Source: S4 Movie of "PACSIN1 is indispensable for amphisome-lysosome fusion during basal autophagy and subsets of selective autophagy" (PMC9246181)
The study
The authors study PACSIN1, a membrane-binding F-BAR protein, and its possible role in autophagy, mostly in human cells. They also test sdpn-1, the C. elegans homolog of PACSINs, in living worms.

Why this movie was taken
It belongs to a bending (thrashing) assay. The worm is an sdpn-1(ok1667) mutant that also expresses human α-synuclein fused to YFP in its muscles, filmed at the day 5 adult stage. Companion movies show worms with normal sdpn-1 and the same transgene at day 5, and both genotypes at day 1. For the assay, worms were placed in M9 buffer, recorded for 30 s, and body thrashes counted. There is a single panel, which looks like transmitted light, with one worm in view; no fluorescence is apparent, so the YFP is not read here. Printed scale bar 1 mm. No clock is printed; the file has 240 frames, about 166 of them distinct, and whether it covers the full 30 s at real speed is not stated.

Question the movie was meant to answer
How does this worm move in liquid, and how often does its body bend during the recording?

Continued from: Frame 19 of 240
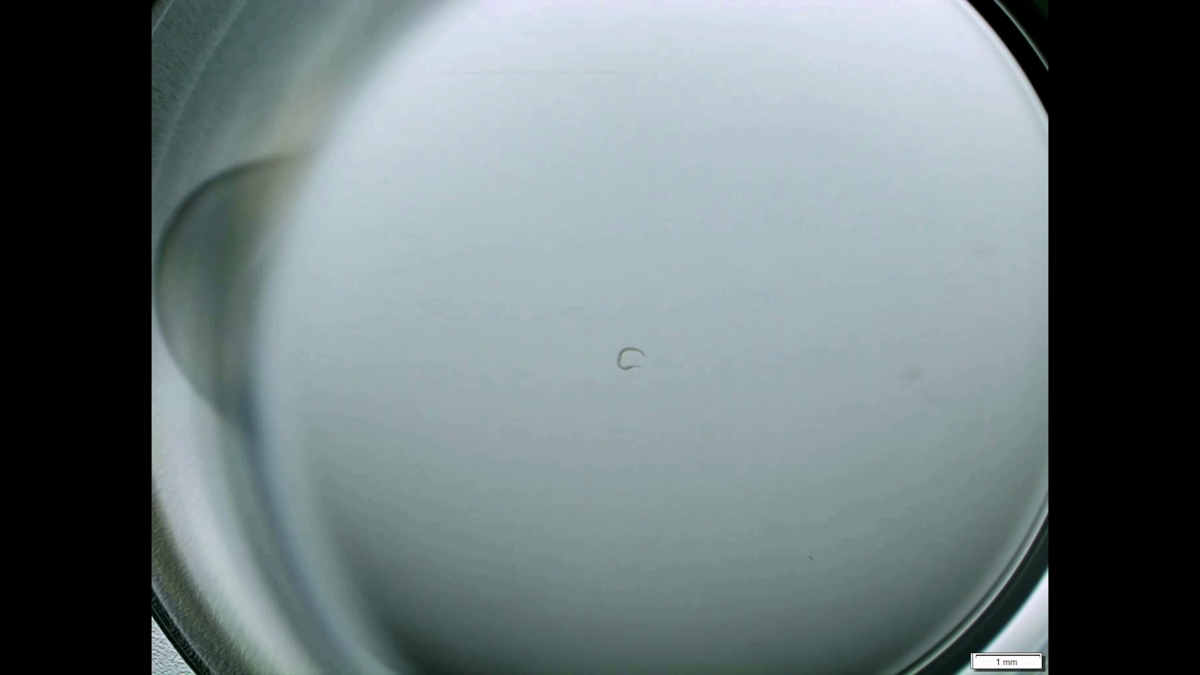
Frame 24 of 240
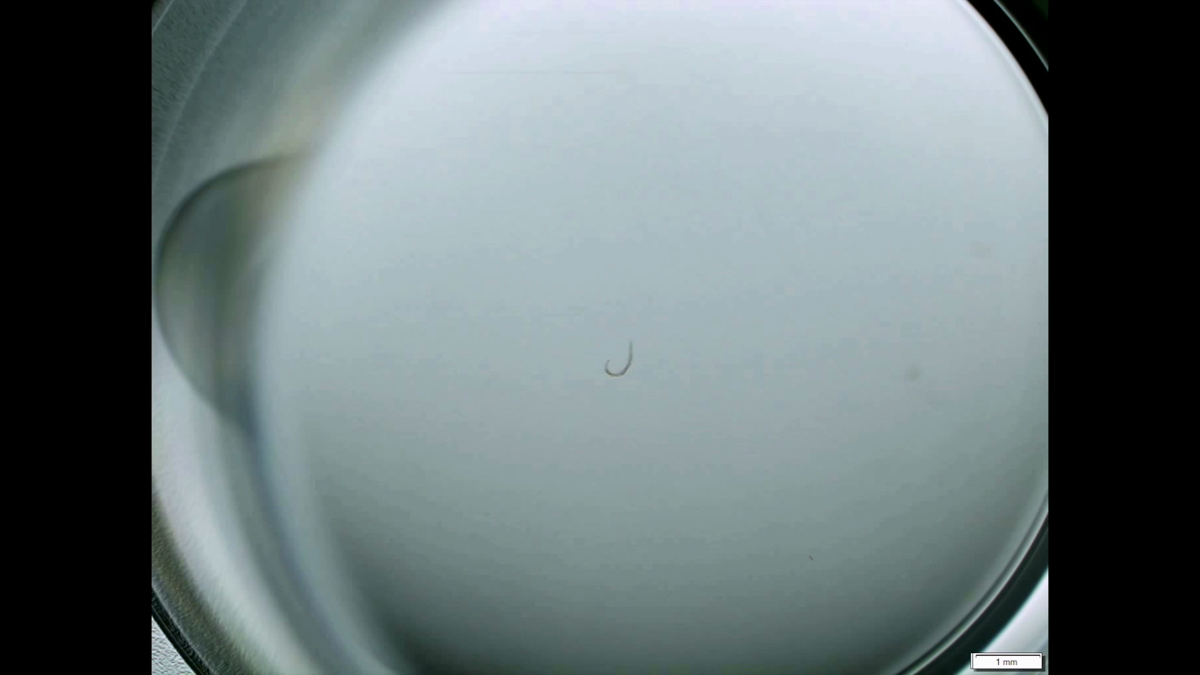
The worm now crosses to the opposite bend, its first clear side-to-side switch. The short arm that was easing open swings fully outward and its tip curls the other way, making an S. In the next step this reversed bend has spread into a deep curve over roughly half the body, while the rest straightens into the shaft of a J. Such an ordered reversal suggests that motor neurons excite muscle on the formerly convex side as the opposite muscle relaxes. Recoil alone would straighten the body but not bend it past straight.

The bend starts at one end and travels toward the other. Forward swimming waves begin at the head, so the leading end is probably the head, though a backward wave is possible.

The earlier idea of a lasting coil is therefore wrong: this mutant can switch sides after a long one-sided hold. If the file spans 30 s, it spent nearly 3 s on one side first. The last step is another oversized jump like the one that opened the coil, so the switch itself cannot be timed closely, but slow initiation may limit thrashing more than the stroke does.

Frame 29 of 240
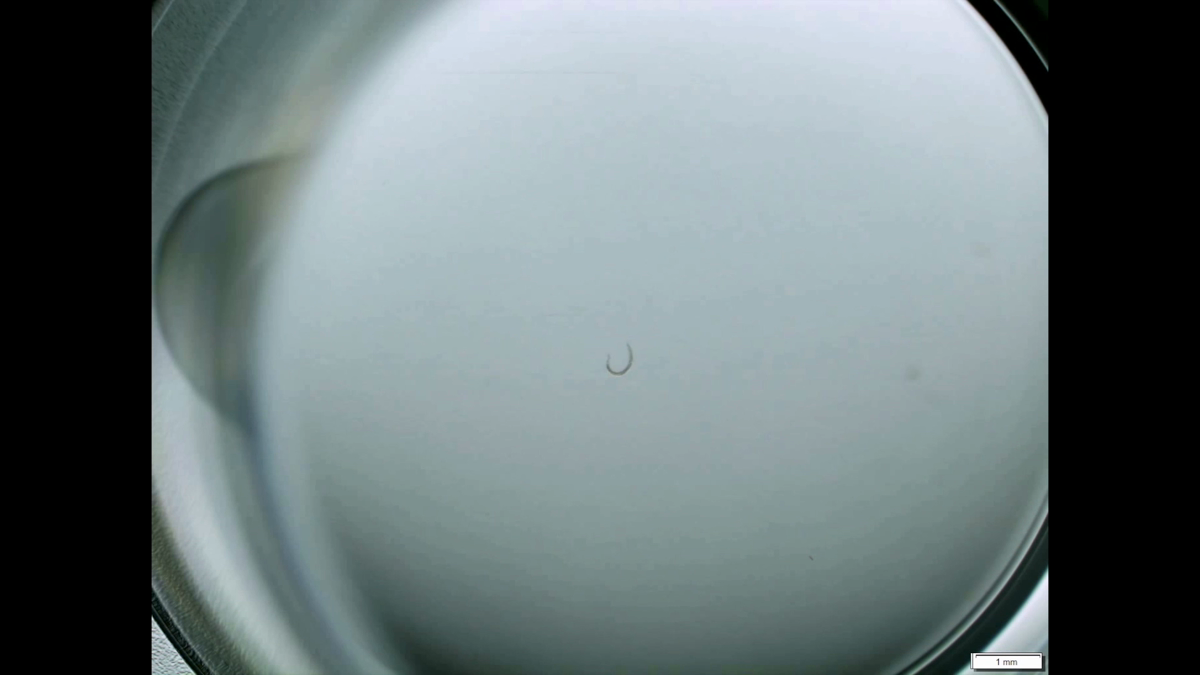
The worm carries the new bend on to the far end of its body. The J is one repeated image until the last step, so there is no evidence of a stall within the stroke. In that step the straight shaft curls inward to the same side as the hook, while the hooked tip eases outward, turning the J into an open U. Muscle along the shaft's inner side has probably now shortened, and muscle at the leading tip has begun to relax or be opposed. Flexion gained at one end as it eases at the other supports a wave travelling along the body, and the whole worm is now bent to the new side.

This completes the first switch of side. Rear muscle is recruited after front muscle, as expected for a wave passed along the motor circuit, so this mutant can still propagate a bend through its whole length once it leaves the coil.

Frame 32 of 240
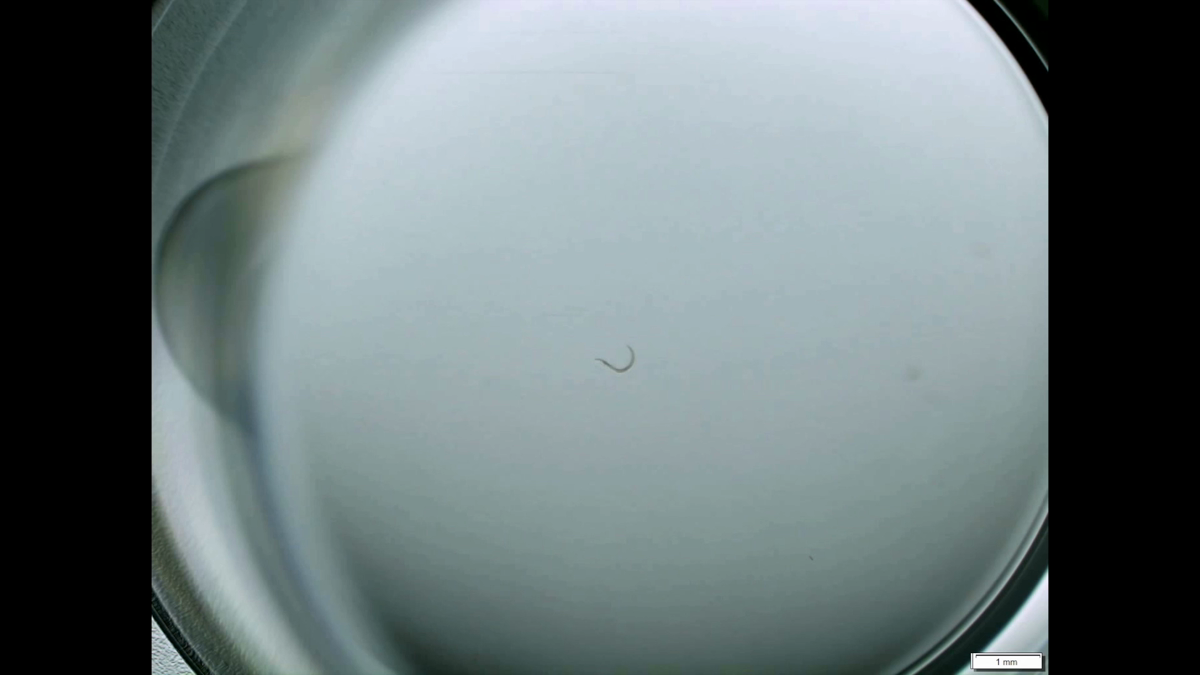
The worm begins its return stroke almost at once, releasing the new bend from one end while the other stays flexed. Over two steps one arm of the U swings outward and straightens, and its thin tip turns slightly the opposite way. The far arm keeps its curve and its tip hooks in a little more; the last step adds no visible change. Concave-side muscle in the opening arm has probably relaxed, and the small reversal at the tip suggests that opposing muscle there is starting to contract.

The opening end is probably the one that led the first switch, since its tip was already easing outward, so this fits a second wave following the first along the body. If the file spans 30 s, the opening took about a quarter of a second, with no long hold at the U. Slow initiation is therefore not a fixed feature of every stroke, and intermittent motor drive fits better. Most of the body has not yet crossed over, so the second switch is incomplete.

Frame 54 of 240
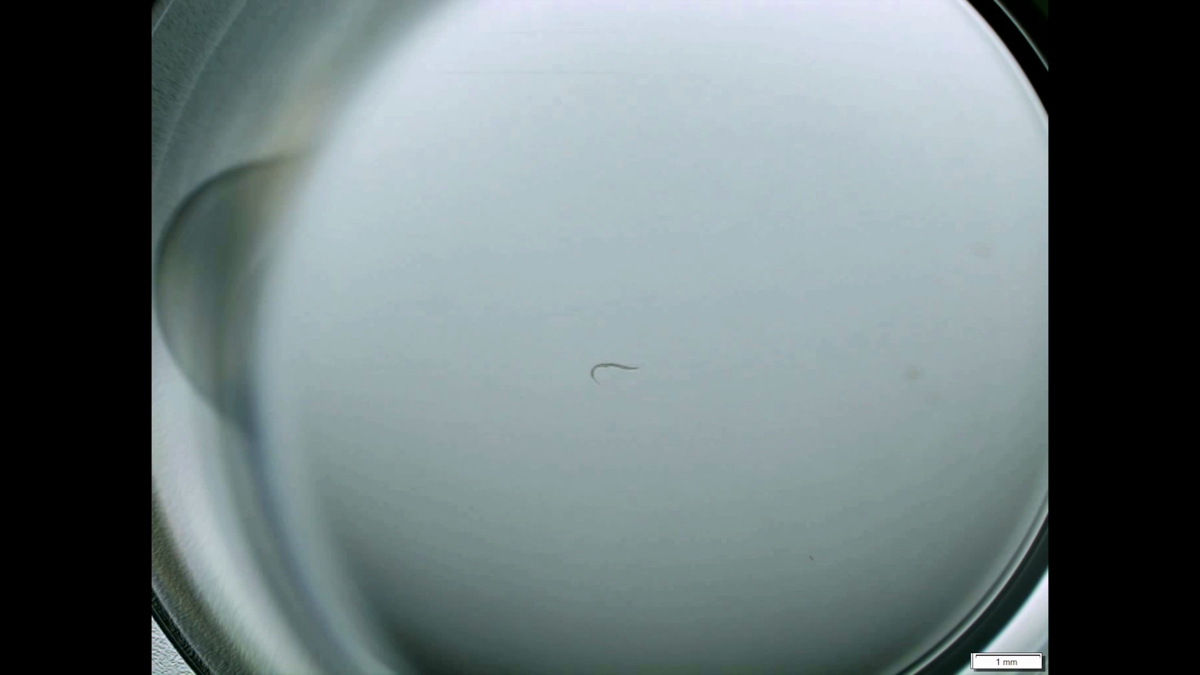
The worm is now swimming in linked, alternating bends rather than making isolated strokes, and its midbody changes side three times. It completes the return stroke at about frame 36, then crosses back at about frame 43 as a new bend starts at the leading tip and spreads into a deep, nearly closed C. The leading half then reverses to make an S, the midbody follows at about frame 53, and the bend deepens into a hook while the far end straightens.

The same end leads each time, strengthening the case that it is the head and that motor circuits are passing a wave tailward. If the file spans 30 s, these crossings come about 0.9 to 1.3 s apart, so a full cycle takes a little over 2 s, against about half a second in healthy young adults. The S that seems to flip into place and then freeze is a skip followed by repeated images, so it does not show fast flips separated by holds. Within this bout the motor wave is slow but continuous, and the outline cannot show whether α-synuclein, loss of SDPN-1 or age is responsible.

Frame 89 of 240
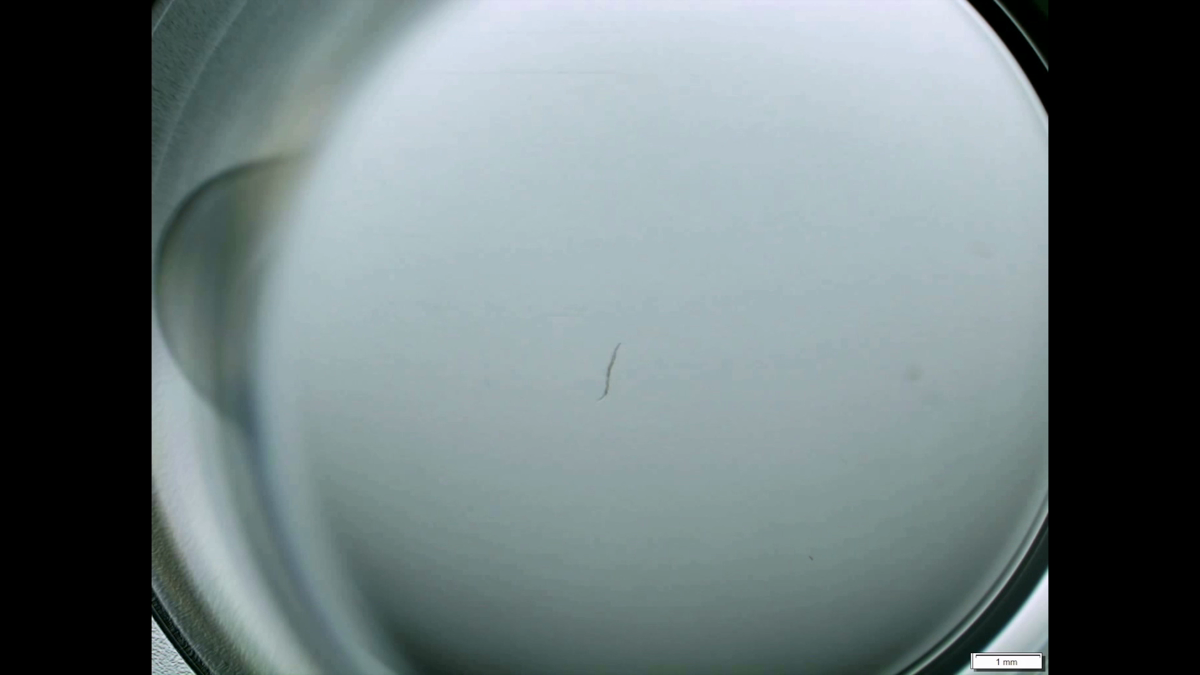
The worm winds itself into a second closed coil, on the same side as the first unless it has rolled over, and holds it for most of this interval. Its hook keeps tightening until it is almost closed by frame 60, the ends meet and then slide past each other, and the ring lasts from about frame 66 to frame 83, a little over 2 s if the file spans 30 s. Counting its entry and exit, it stays bent to this side for more than 4 s. The distinct images within the ring differ only slightly at the tips, so this is a real hold by the worm. It then opens into a hooked arc and a nearly straight, shallow S, with the leading tip already curled the opposite way while a trace of the old curve remains at the far end. How fast it opened cannot be told, because images are skipped there.

Coiling therefore recurs, and the linked strokes were a bout within halting swimming. Prolonged one-sided excitation or delayed switching between sides is more likely than simply weak muscle, since a tight coil needs sustained shortening. In wild-type worms, curling in liquid increases with age (PMC4102393), so this worm alone cannot tie it to α-synuclein or SDPN-1 loss.

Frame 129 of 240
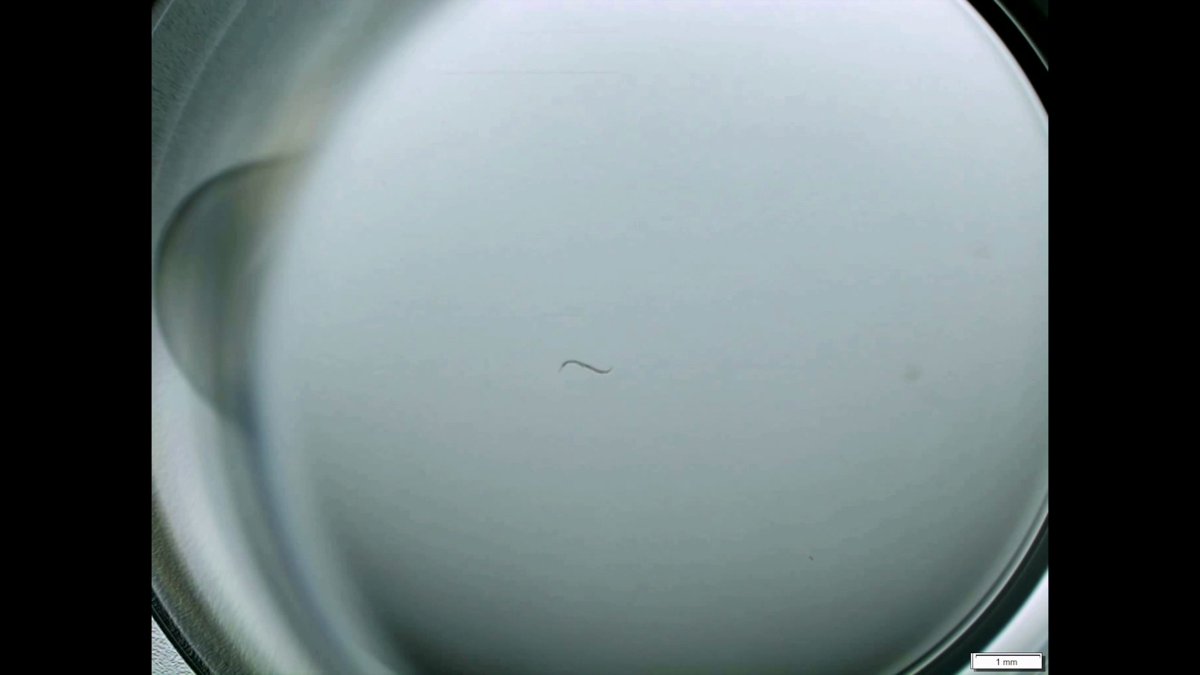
The worm has left its coil and swims in slow, ordered alternating bends, changing side four times by this point, at about frames 90, 104, 118 and 129. Each bend begins at the same end and runs to the other: an S becomes a J or a deep U, the arm that bent first swings out, and its tip curls the opposite way. The interval closes on such an S, with the old bend leaving at the far end.

If the file spans 30 s, crossings come about 1.6 s apart, so a full cycle takes a little over 3 s, slower than in the bout before the coil. The U that appears to wait before the last crossing is a repeated image, so the extra time cannot be placed at the side switch; the whole wave seems to run slowly. The bends stay deep but stop short of the closed ring, so muscle force is still there. The body centre has now shifted about 0.7 of a body length since the start, and in this interval it moves toward the leading end, which supports forward swimming with that end as the head. The cause of the slow rhythm remains unassigned.

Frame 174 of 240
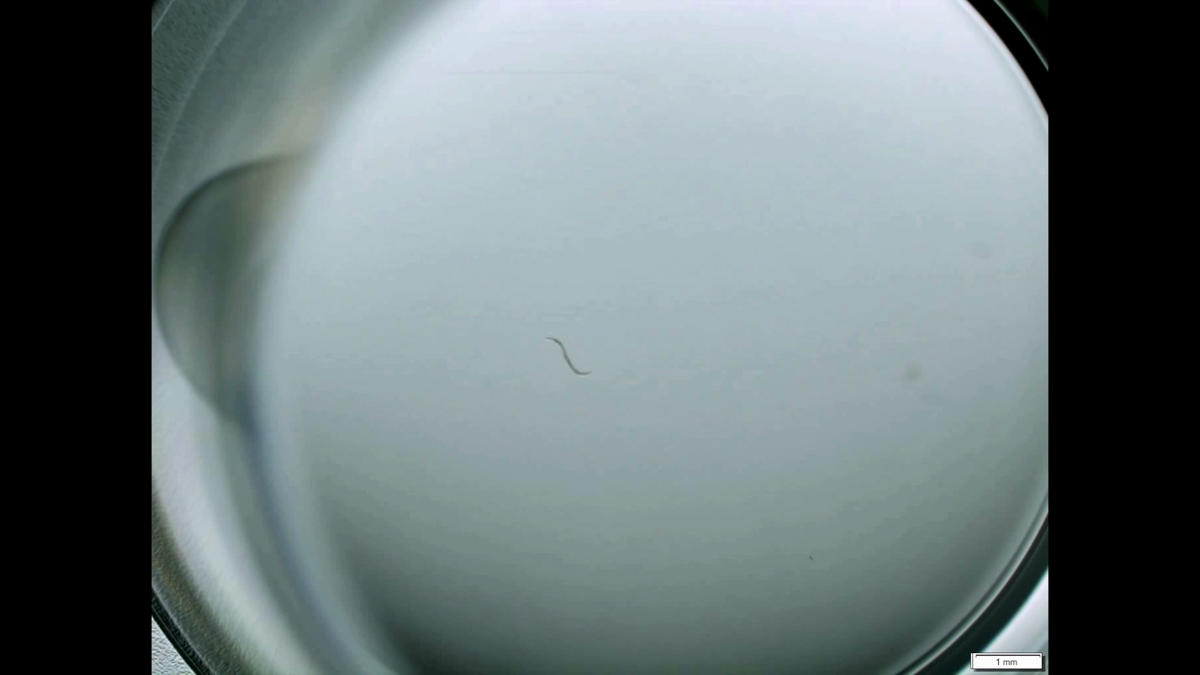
The worm is swimming faster than in the previous interval: its midbody changes side six times, at about frames 137, 144, 150, 156, 168 and 174. Each bend again starts at the same end and spreads along the body, giving U and S shapes in alternation, and the final stroke takes the worm from one U through an opposite U to an S much like the one it started from.

If the file spans 30 s, crossings average just under 1 s, the quickest about 0.8 s, so a full cycle lasts about 2 s against more than 3 s before. Only the crossing that begins near frame 156 is as slow as those earlier, taking about 1.5 s. The far half seems to flip in one step and the new U to freeze, but these are a skip and repeated images and do not place a delay at either the side switch or the spread of the bend. The motor circuit can therefore raise its rhythm again well after the coil, with no sign of progressive failure. The bends are a little shallower than the earlier coils, and the body centre advances about a third of a body length. Motor circuit and muscle causes of the slow rhythm remain unseparated.

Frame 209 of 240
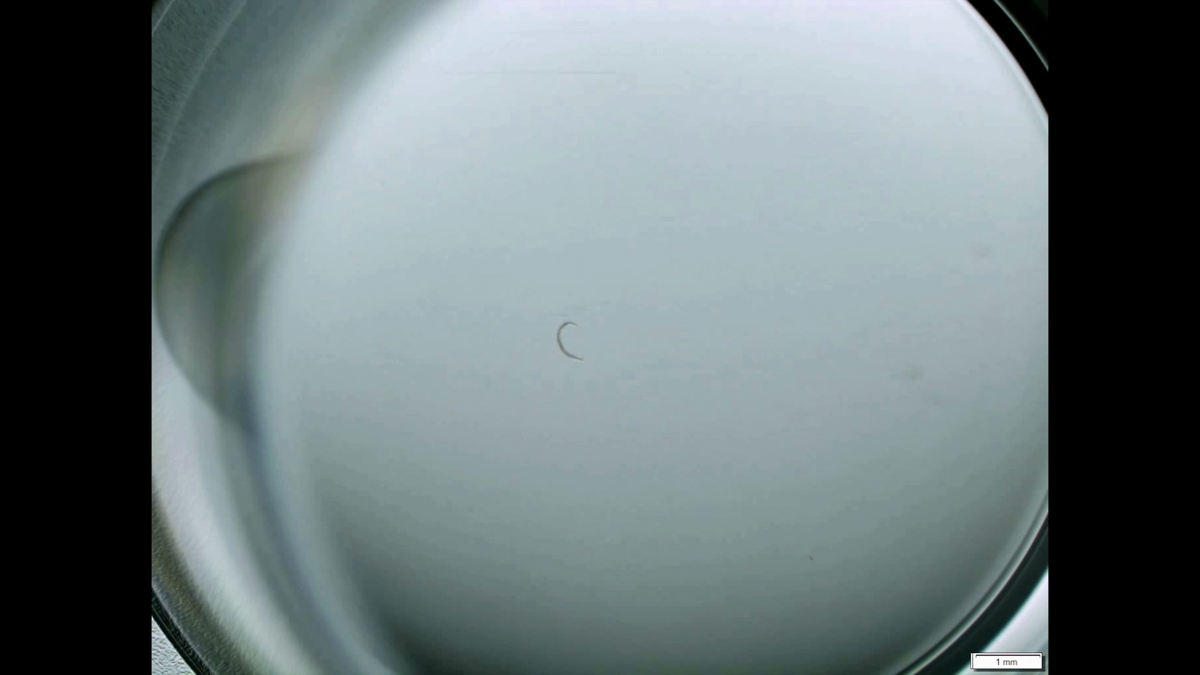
The worm keeps alternating, changing side about four times, near frames 175, 187, 192 and 204, but one of these bends is held much longer than its neighbours. After the crossing near frame 192 it stays a deep C for about 12 frames, 1.5 s if the file spans 30 s, while the bend before it lasted less than half as long. The later images of this C do differ: the far end slowly curls in while the leading tip stays angled outward, so the body is really tightening at a slow rate. It then appears as a J, hooked at the end that was turned outward and nearly straight beyond, and that bend spreads into a C on the opposite side.

Muscle on the new concave side has therefore probably been recruited in order from the same leading end, most likely the head. The J appears across one of the file's skips, so the speed of that switch cannot be read. Crossings average about 1.1 s, with uneven spacing, and late in the recording motor output is irregular rather than steadily failing. Delayed or intermittent motor drive fits this uneven spacing, but neither α-synuclein nor SDPN-1 loss can be assigned as its cause here.

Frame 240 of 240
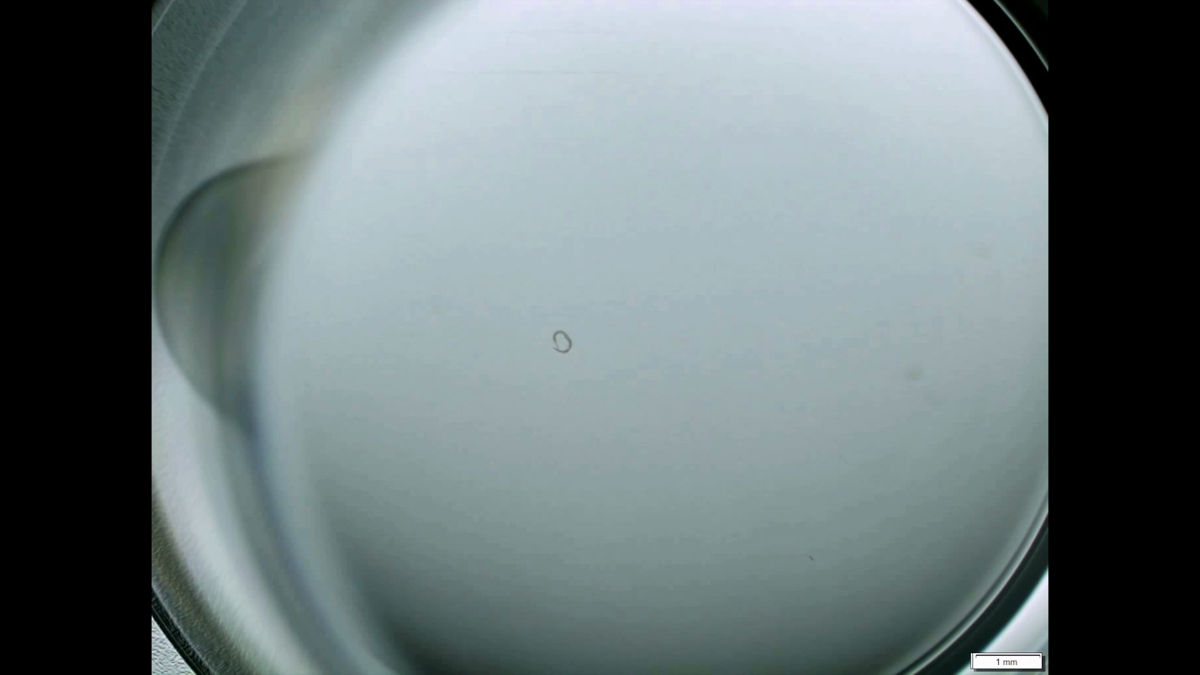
The worm ends the recording as it began, curling slowly into a closed coil. It switches sides once more, at about frame 216, and then stays bent to that side to the end, about 24 frame steps or 3 s if the file spans 30 s. It is an open C at first; the ends draw together over many distinct images, and at the very end the leading tip curls inside the other end, which points slightly outward. Unless the worm has rolled over, this coil bends to the same side as the two before it. Muscle on the concave side is thus probably still shortening, and no release is visible.

Repeated coiling argues against a simple start-up effect of transfer into liquid, and a shared side would suggest that excitation of one side lasts longer or is weakly inhibited. Over the whole recording the midbody changes side 18 times, about nine full bends, few of them outside its two swimming bouts. Overall, this mutant swims with deep but slow, irregular bends broken by long coils, and assigning a cause to SDPN-1 loss, α-synuclein or age needs the companion movies.

